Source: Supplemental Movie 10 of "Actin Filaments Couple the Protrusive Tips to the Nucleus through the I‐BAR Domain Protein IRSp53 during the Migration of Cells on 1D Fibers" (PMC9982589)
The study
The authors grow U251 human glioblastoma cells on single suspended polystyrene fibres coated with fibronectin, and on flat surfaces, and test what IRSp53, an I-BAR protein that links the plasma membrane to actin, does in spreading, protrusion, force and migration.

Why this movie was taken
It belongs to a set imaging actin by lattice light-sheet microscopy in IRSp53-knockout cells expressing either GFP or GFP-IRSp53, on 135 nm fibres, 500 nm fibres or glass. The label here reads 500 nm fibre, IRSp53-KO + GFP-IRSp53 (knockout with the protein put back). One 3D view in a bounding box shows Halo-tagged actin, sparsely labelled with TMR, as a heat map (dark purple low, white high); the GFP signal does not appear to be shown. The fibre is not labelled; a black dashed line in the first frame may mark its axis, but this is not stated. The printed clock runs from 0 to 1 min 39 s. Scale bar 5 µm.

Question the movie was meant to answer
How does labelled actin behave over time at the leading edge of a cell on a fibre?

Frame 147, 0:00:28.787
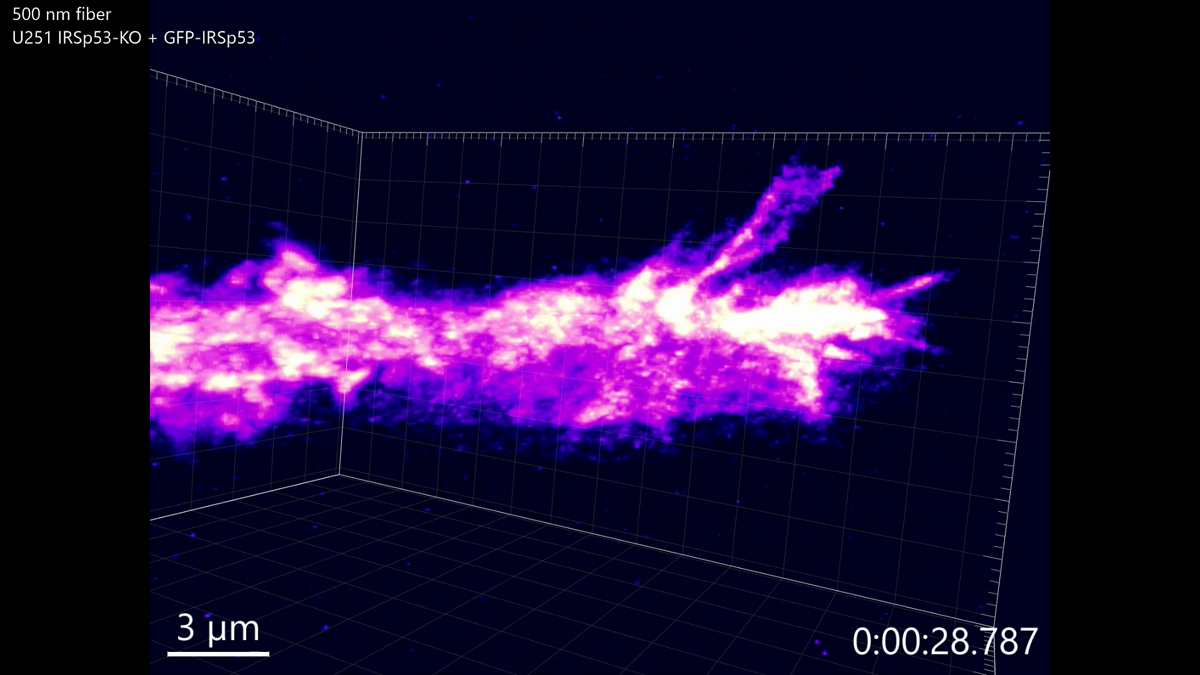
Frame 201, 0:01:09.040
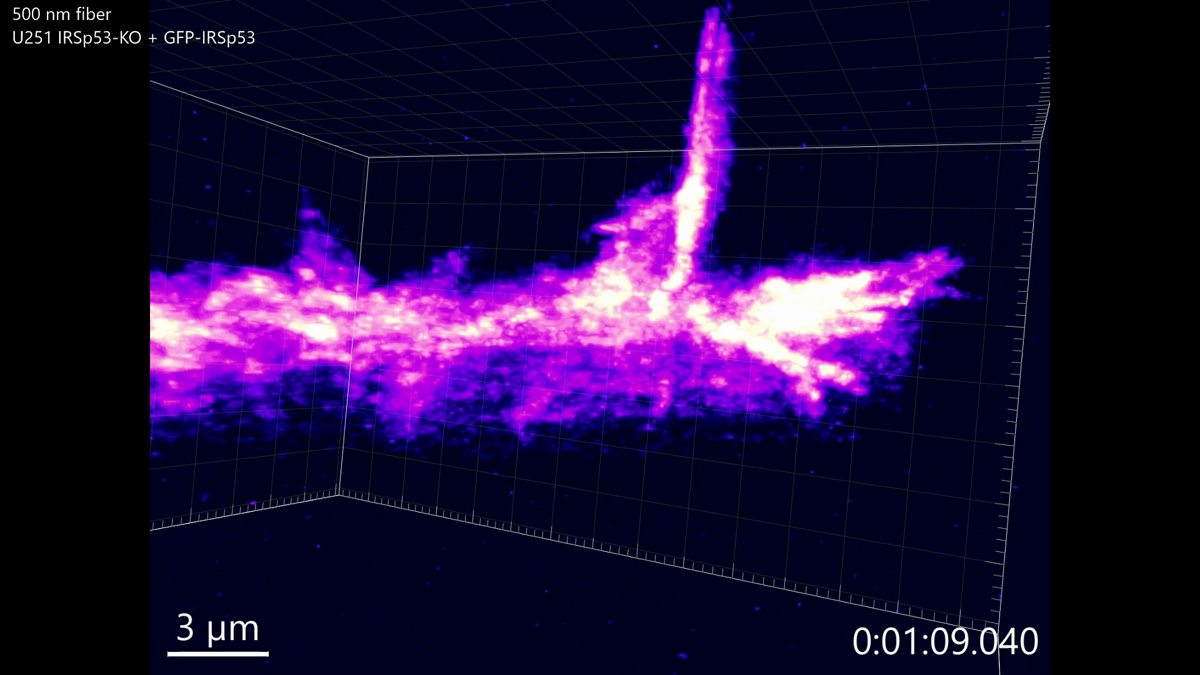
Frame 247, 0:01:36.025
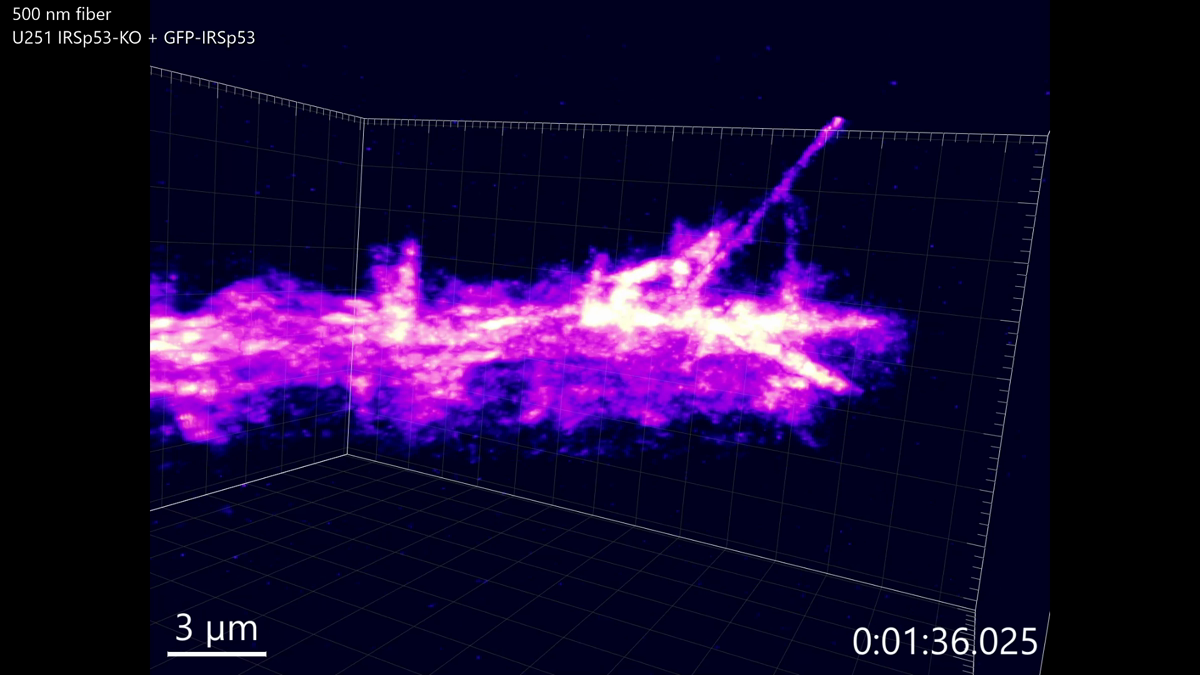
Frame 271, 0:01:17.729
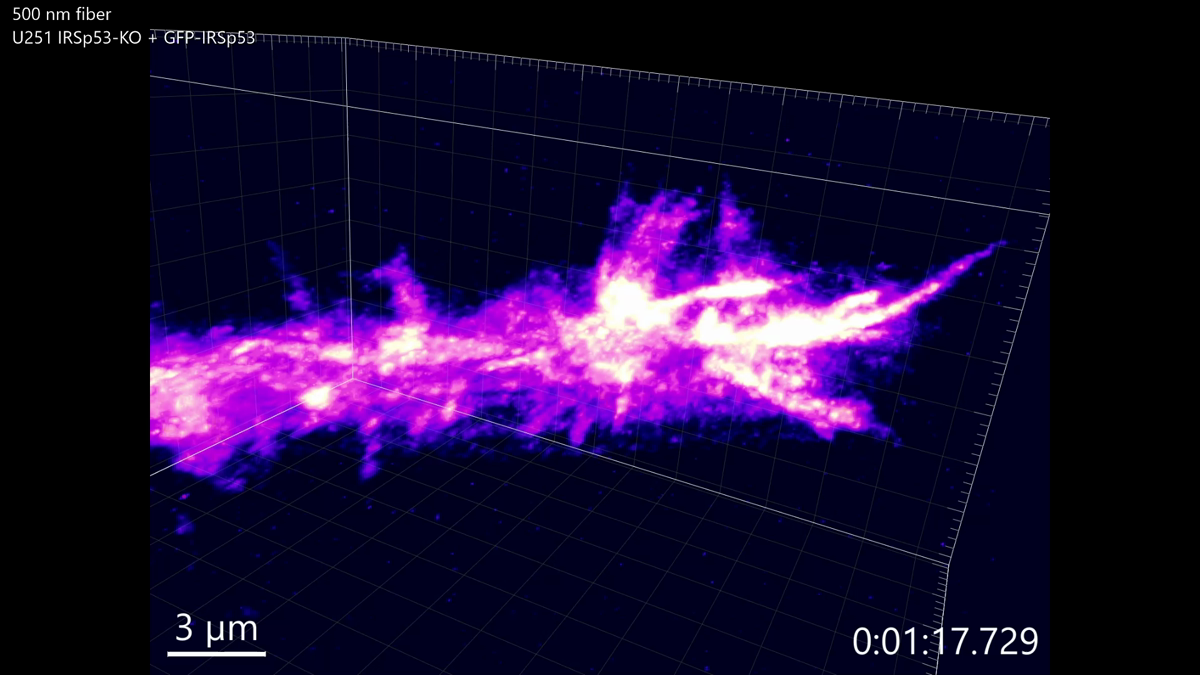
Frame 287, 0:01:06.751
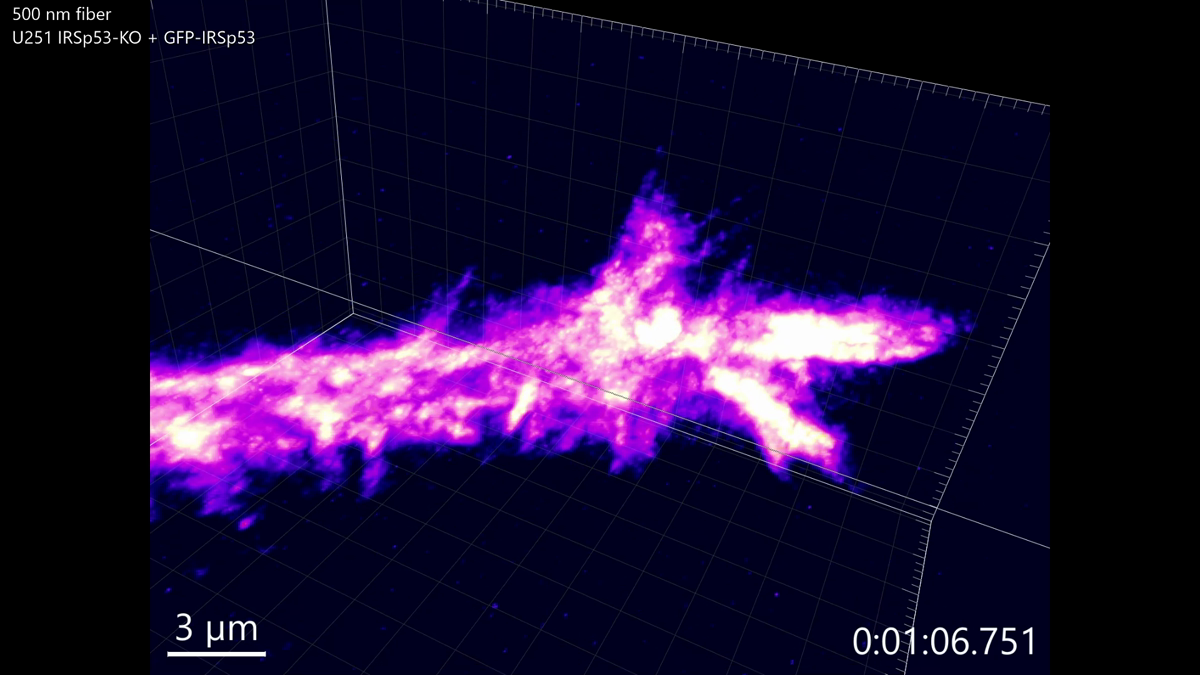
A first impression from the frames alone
A stiff actin rod is thrown about half a turn across the cell in seconds. Seen: the rod drops to one side by about 62-67 s, rises at 69-70 s, then lies low over the front on the opposite side by 74-84 s. Its tip covers about 12 µm in 3.5 s while the shaft stays about 8 µm long, so it pivots at its root rather than growing. Known: filopodia can rotate by actin-core twisting, but under about 1 degree per second (PMC8960877), and twines on suspended fibres swing freely (PMC7374753). Inferred: the fast stroke after a slower descent (52-62 s) could be release of stored bending or torsion, a myosin-driven pull, membrane tension, or fluid drag. Nothing in the label identifies the drive.

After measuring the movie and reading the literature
Actin blade on a cell sweeps over fast
In one filmed brain-tumour cell on a thin fibre, a side arm of actin about 8 micrometres long swung from one side of the cell front to the other in about eight seconds, turning roughly 100 degrees in the last four; what drove it is not known.

One swing was seen, in one cell, in one of five movies. The arm could not be followed through every volume, and its position during the fastest part is known from a single view, so that it is one and the same arm is strongly suggested but not proven. Its cause is untested.

The arm begins as a broad fin near the front and becomes a narrow blade, sometimes double and forked. The first reader's sequence holds: out to one side by 66 s, rising at 69-70 s, on the opposite side from 74 s. Because the movie replays the same times from several directions, the image changes interleave, and the bounding box gives the camera, so root and tip can be placed in three dimensions. The arm turns 141+-9 degrees between 66 and 74 s, 101+-7 of them in the last 3.75 s, and its tip is displaced 12.3 um, while length stays at 7.5-8.5 um. At 72.7 s one of two possible positions lies on the arc. At 74 s the choice of side does not rest on the faint tip alone: an arm on the near side would have to appear below the cell in frame 416, and none is there (position worked by hand).

Several checks were weak or went the other way. Some ray pairs miss by more than 1 um; root estimates at 55 and 70 s differ by about 1.6 um; a stationary blob supports the geometry only up to 70 s; a static-protrusion control missed by about half a micrometre, and image registration failed as a control. The arm is clipped by the roof of the imaged volume before 58 s, so constant length cannot be claimed there.

Drag on such an arm is minute (inference), so its speed alone implies neither a strong motor nor stored energy. Elastic recoil fits poorly, since the arm passes well beyond upright and is fastest late. Thermal wobble seems too small. Local flow is not excluded. A curling ruffle at its base at 70-73 s may pull on it, but this is a guess. IRSp53 cannot be credited: no comparable swing was noticed in Movies 7, 8, 9 or 12, including another GFP-IRSp53 cell on a fibre.

The source paper reports actin flow only; Figure 8B appears to show the arm without comment. The nearest known result, from the same senior author, is that ruffle-derived twines on suspended fibres swing freely in 3D. Filopodial rotation is reported at under about 1 degree per second on average, and coiling takes minutes. What is left as new is one measured arc and speed: a new case of a known kind.

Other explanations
1. One arm vanishes and another grows on the far side (about 0.15). For: 3.7 s gaps, one view at 72.7 s, faint far tip. Against: similar length, position on the arc, and regrowth would need over 2 um/s.
2. Camera or rendering (under 0.03). Against: box camera is steady in frames 181-211 and coordinates are camera-corrected.
3. Whole front rolling round the fibre (about 0.05 as sole cause). Against, by eye only: rear shaft and other protrusions do not turn 100 deg. The numerical controls do not settle this.
4. Local flow at about 4 um/s (drive, about 0.15). For: drag is tiny. Against, by eye: nearby fins are not all swept. No beads, so untested.
5. Release of stored bending or torsion (about 0.15). For: slow swing one way, faster return. Against: passes far beyond upright, and the faster phase is late, whereas overdamped recoil should slow. Rest position is unknown.
6. Twist of the actin shaft as in PMC8960877: published means are some 50 times slower; untested here.
7. Thermal wobble: estimated too small for the large stroke.

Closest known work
Nearest: PMC7374753 (opened in passages; same senior author, suspended fibres): ruffles stratify by folding and buckling into twines that swing freely in 3D, sway from the base and attach to neighbouring fibres in seconds. Same: origin, shape, swinging. Differs: fibroblasts; passages read give no arc or angular speed. PMC8960877 (opened in passages): filopodia rotate and twist, mean tip speed 0.11-0.53 deg/s; far slower. PMC10497540 (opened in passages): ruffle coiling, nearly full turn in about 350 s. PMC8042924, PMC5614560, PMC8355319: titles and openings only. Left as new: a measured arc and speed for one twine-like arm in a glioblastoma cell.

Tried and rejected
Automatic box tracking failed at the zoom change and was replaced by hand-marked corners with refinement. Frame loading ran out of memory; one pose run printed nothing. Phase correlation and the lower-protrusion prediction were not clean controls. Single-view length-constrained directions are two-fold ambiguous and are used only where a second view decides, except 72.7 s, which stays ambiguous. 80-96 s was not triangulated. Heat-map values were not used because much of the cell is saturated.

